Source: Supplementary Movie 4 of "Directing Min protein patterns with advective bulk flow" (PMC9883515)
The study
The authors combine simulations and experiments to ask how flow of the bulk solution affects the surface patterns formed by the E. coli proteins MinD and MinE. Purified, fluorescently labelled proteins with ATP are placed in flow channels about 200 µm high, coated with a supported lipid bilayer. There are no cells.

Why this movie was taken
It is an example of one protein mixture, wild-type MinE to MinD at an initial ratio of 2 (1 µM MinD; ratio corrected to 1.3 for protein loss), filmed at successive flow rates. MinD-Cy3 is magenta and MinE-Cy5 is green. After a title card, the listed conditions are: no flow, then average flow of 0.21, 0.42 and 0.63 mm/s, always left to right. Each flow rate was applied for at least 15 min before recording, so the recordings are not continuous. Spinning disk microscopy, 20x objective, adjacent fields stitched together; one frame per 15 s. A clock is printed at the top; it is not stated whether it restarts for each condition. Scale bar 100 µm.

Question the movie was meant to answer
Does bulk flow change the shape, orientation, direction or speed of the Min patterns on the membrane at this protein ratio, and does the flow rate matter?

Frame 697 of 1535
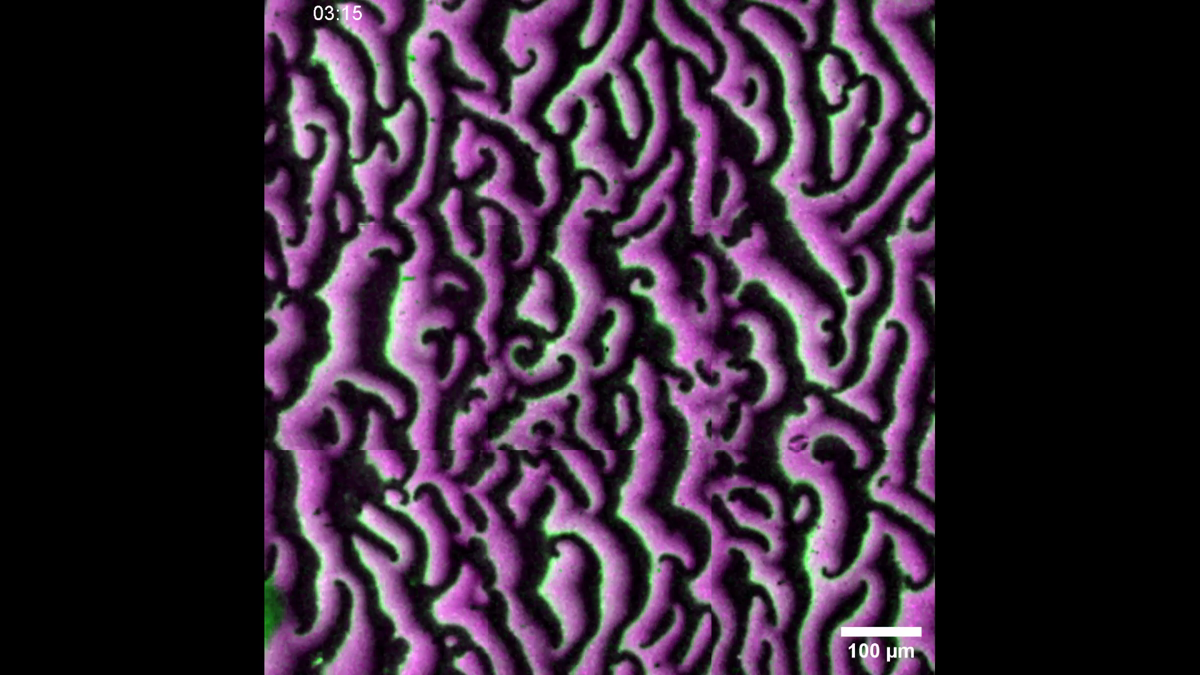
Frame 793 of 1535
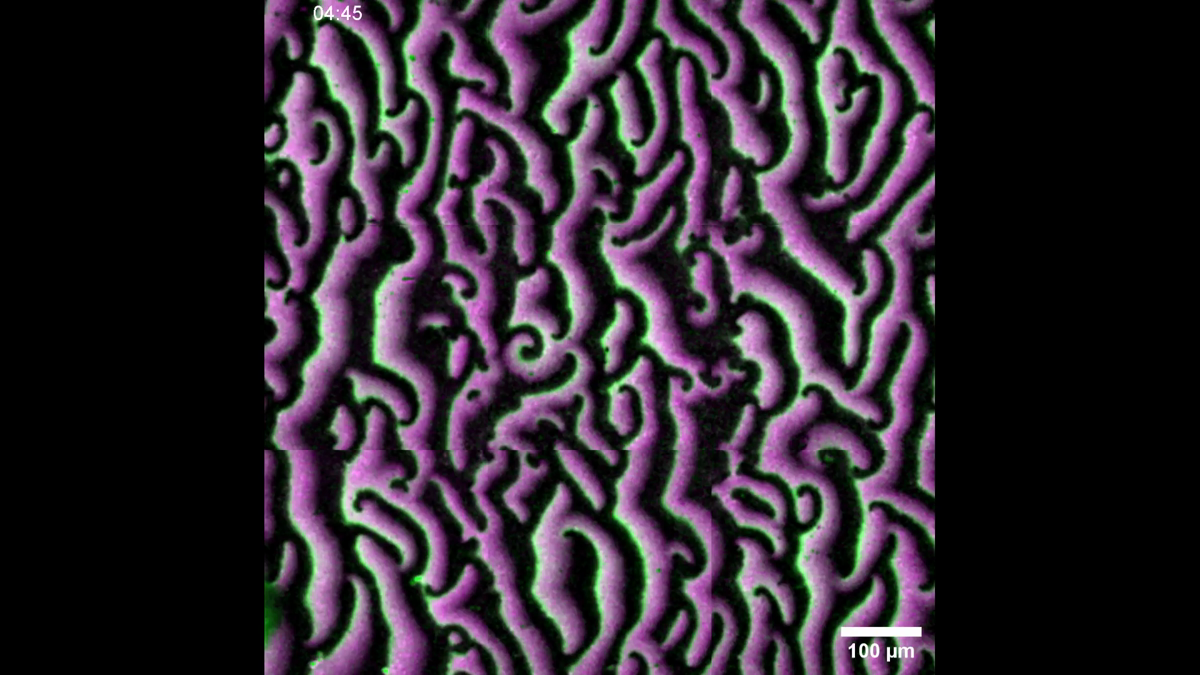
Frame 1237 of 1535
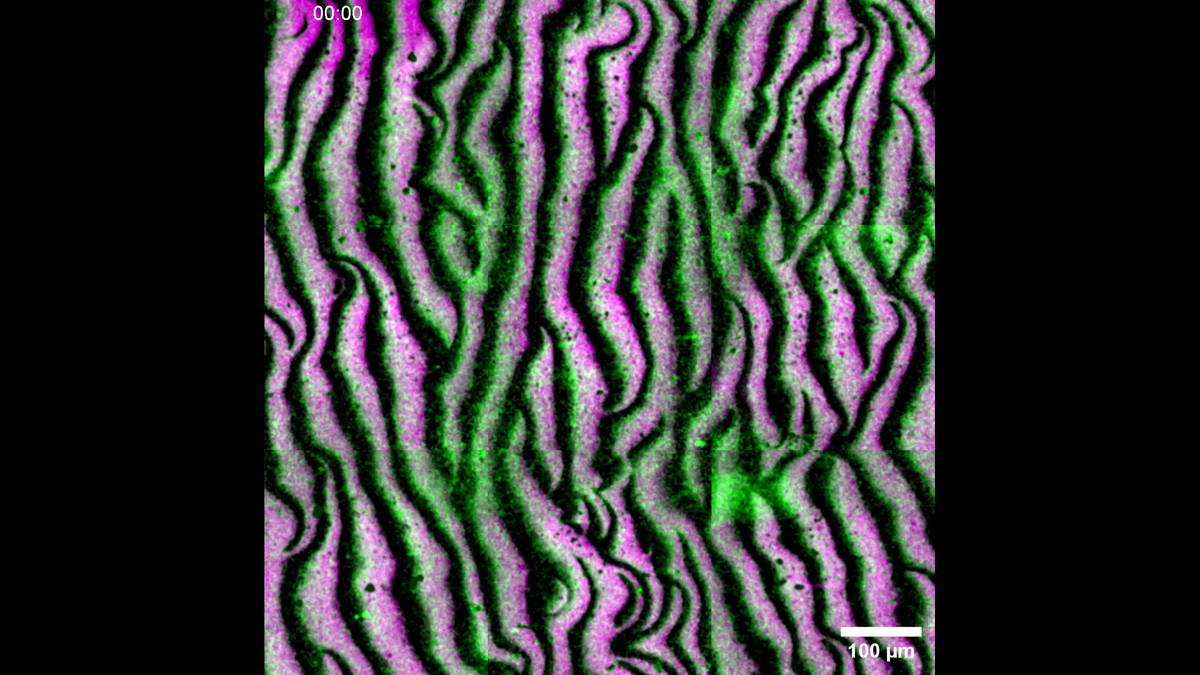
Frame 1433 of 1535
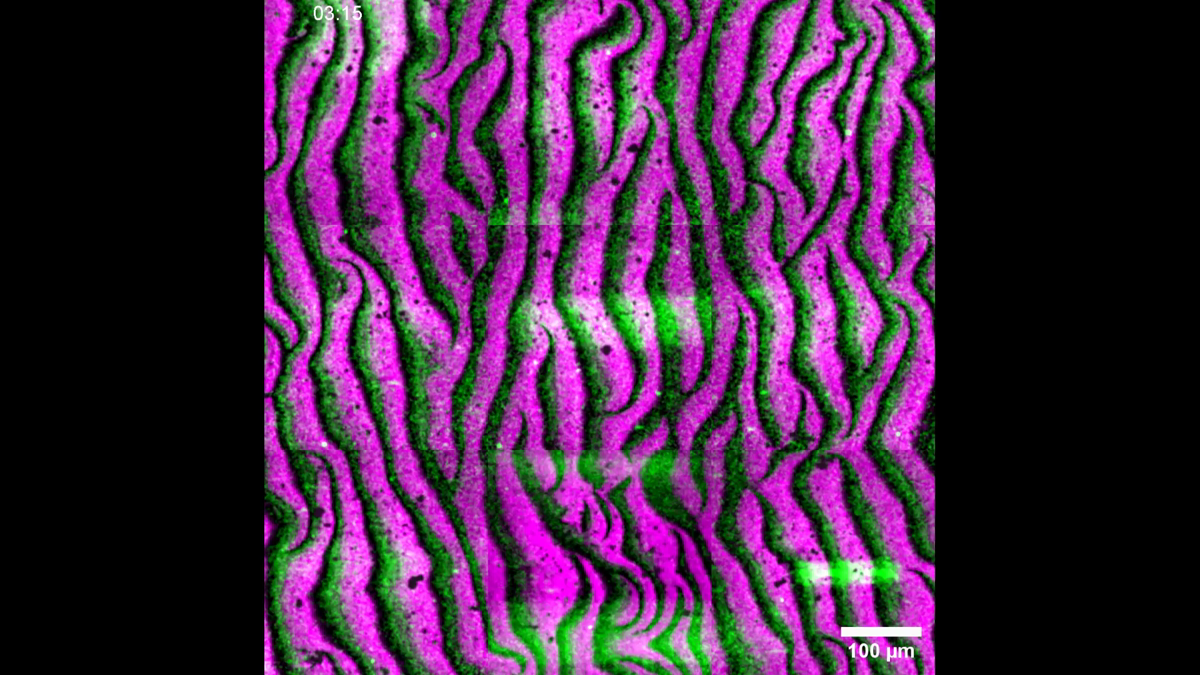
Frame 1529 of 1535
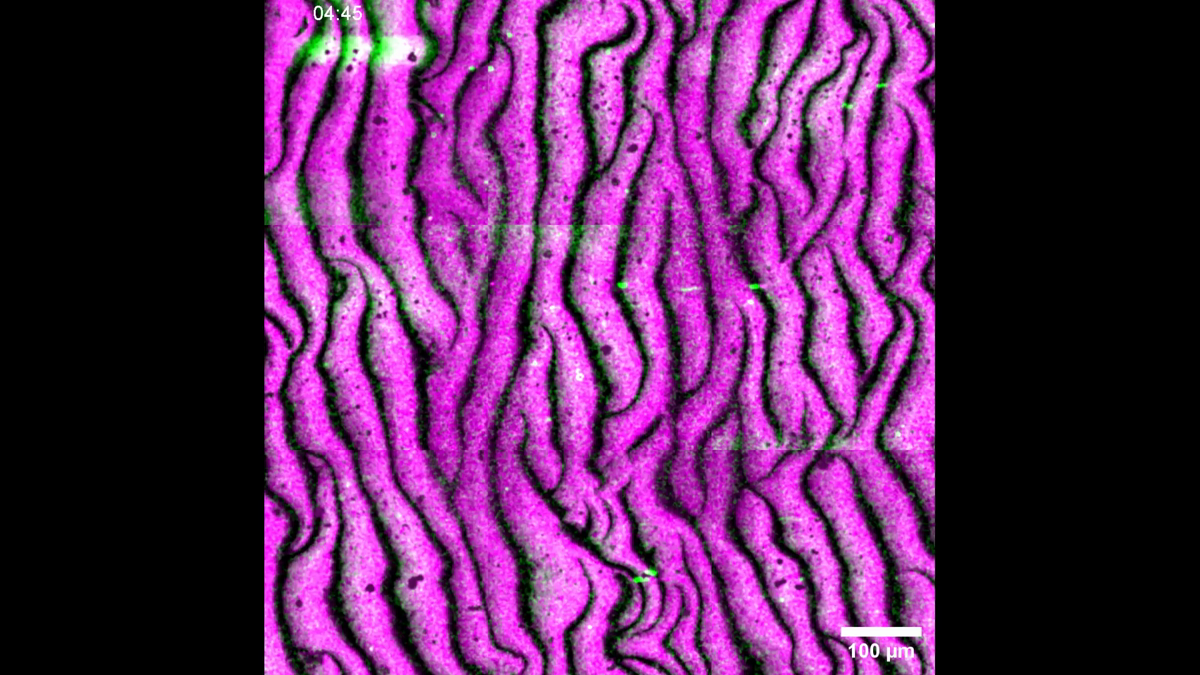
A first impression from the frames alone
Cycle slows several-fold and MinE falls a minute behind MinD as flow rises. Seen and measured in the notes: the cycle goes from about 80 to 100, 240 and then 330 s, and MinE's delay behind MinD from about 6-7 s to half a minute and then a minute. The later frames agree: a MinD-only margin appears downstream (1310-1354) and MinE becomes a broad upstream zone instead of a thin rim. Established: MinE stimulates the hydrolysis that releases MinD, so slow MinE build-up should lengthen the cycle. Inference: advection removes released MinE that would otherwise rebind locally, so the near-membrane MinE:MinD ratio falls below the nominal one. Protein loss, ageing or ATP depletion are confounded with flow because flow only increased. The 0.42 mm/s recording is not in these final sheets, so its values come from the notes.

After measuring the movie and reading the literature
Flow slows Min waves; imaging may exaggerate MinE's lag
In this one experiment the protein waves cycle several times more slowly at the two fastest flows, as the authors already plotted, while most of the growth in MinE's share-of-cycle delay behind MinD appears only after filming starts and is largest near image-tile borders, so imaging is the likelier cause, though this was not tested directly.

What is untested comes first: no recording here varies the light dose or returns to zero flow, so the cause of MinE's growing lag is inferred, from one experiment.

Min proteins form travelling bands: MinD loads on the membrane, MinE builds up towards the rear and drives MinD off. The first reader said faster flow lengthens the cycle several-fold and leaves MinE up to a minute behind, because flow carries released MinE away.

The slowing is there in 2 of 2 faster-flow recordings, not at 0.21 mm/s. Cycles are 78, 98 and about 229-256 s at 0, 0.21 and 0.42 mm/s; at 0.63 less than one cycle was filmed and phase advance implies 317 s early, 565 s late. The authors plot this in Fig. 4F and S18, with a no-flow control, and the addendum states it again for 5 uM MinE. It is known.

The lag averages 5, 7, 37 and 52 s. Image by image, 3 of 3 flow recordings start with MinE 0.073-0.083 of a cycle behind: about 7, 14 and 26 s, mostly a stretched cycle. It then climbs to 0.17 and 0.29 in 2 of 2 slow recordings and in 0 of 2 fast ones. Flow had already run at least 15 minutes. Readable segments of Movies 3 and 5 are flat, but contain no slow waves.

Along the x-borders of the 3x3 tiles, where light is presumably doubled, lag starts lower than at tile centres and ends higher in 2 of 2 slow recordings (0.308 vs 0.233 at 0.63), with no reversal at 0.21. The flow does not know where tiles meet. I therefore think the excess is imaging-induced, at about 65%.

Several measurements go against this. The lag falls again late in both slow recordings though exposure continues. The y-borders at 0.42 show little or nothing. MinD speed shows no consistent border effect. A bleaching-only model plateaus, is too weak at 0.63, and predicts a drift at 0.21 that is absent. Unsteady flow, processing of recordings shorter than a cycle, or true photodamage are not excluded. MinE first moves more slowly than MinD, but at 0.63 this reverses late, when MinE is noisy.

MinE washout remains possible for the slowing; the growing lag is poor evidence for it. Caution for reuse: compare first images across flow rates. Not seen, because the call budget was spent: the images of Figs S19, S20 and S21, the last two from this experiment; their captions concern wavelength, speed and direction.

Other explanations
A. Advection removes released MinE, lowering local MinE:MinD (~25% as a contributor to slowing; not tested; ~12% for excess lag). For: MinE drives MinD release (established). Against for the lag: flow had run at least 15 min, yet the lag starts at the same fraction; tile borders are unrelated to flow.
B. Protein loss, ageing or ATP depletion as sole cause of slowing (~12%). For: flow only increased; protein lost to tubing (corrected 1.3). Against: no-flow control, addendum. Does not predict a minute-scale lag drift restarting near 0.08.
C. Unsteady flow during recordings (~12%). For: MinD speed and lag at 0.42 change and partly recover. Against: predicts no tile pattern.
D. Processing or display (~12%): mean-normalisation, illumination map, static subtraction and tile-level correction on recordings shorter than about one cycle, or a border artefact growing with bleaching. For: 3.7% of MinD pixels clip at 0.63; MinE time-mean is large, 0.49 of instantaneous amplitude. Against: phase is unaffected by gain; clipping <0.5% at 0.42; lattice absent or opposite at the first images and at 0.21.
E. Sequential channel capture (~1%): a fixed offset of at most 15 s, not a drift.

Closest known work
Nearest opened: PMC9883515 (source). Same: slowing with flow, no-flow control. Left as new: only the lag measurement and its drift during filming, probably an artefact. PMC11297173 (addendum, text opened): decreasing velocity with flow stated for new 5 uM MinE data at 1 frame/s; new data also at 2, 3 and 10 uM, figures not viewed; gives photodamage as the reason for 15 s sampling; no lag. PMC5217063 (opened by keyword): confined chambers, no lag result in passages returned. Not opened, listings only: PMC5473585, PMC8155659, PMC3854456, PMC10691731. No paper found on imaging light changing the MinE-MinD lag; titles and abstracts of openly licensed papers only.

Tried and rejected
Whole-recording temporal phase alone supports the first reader but hides the drift; per-image phase used instead. Fit of MinE as wave plus frozen first image: coefficients unstable and sign-changing, so no support for a frozen MinE ghost. Seam effect on MinD speed: inconsistent (0.63: 0.051 vs 0.044, then 0.061 vs 0.054, then 0.044 vs 0.051; 0.42 no clear difference). Tile-folded y profile at 0.42: flat. A check returned nothing; redone in a check. Movie 3 segment 2 not separated; movie 5 aliased, and some temporal fits in both failed. Not done: seams tested one by one; Figs S19-S21 images.

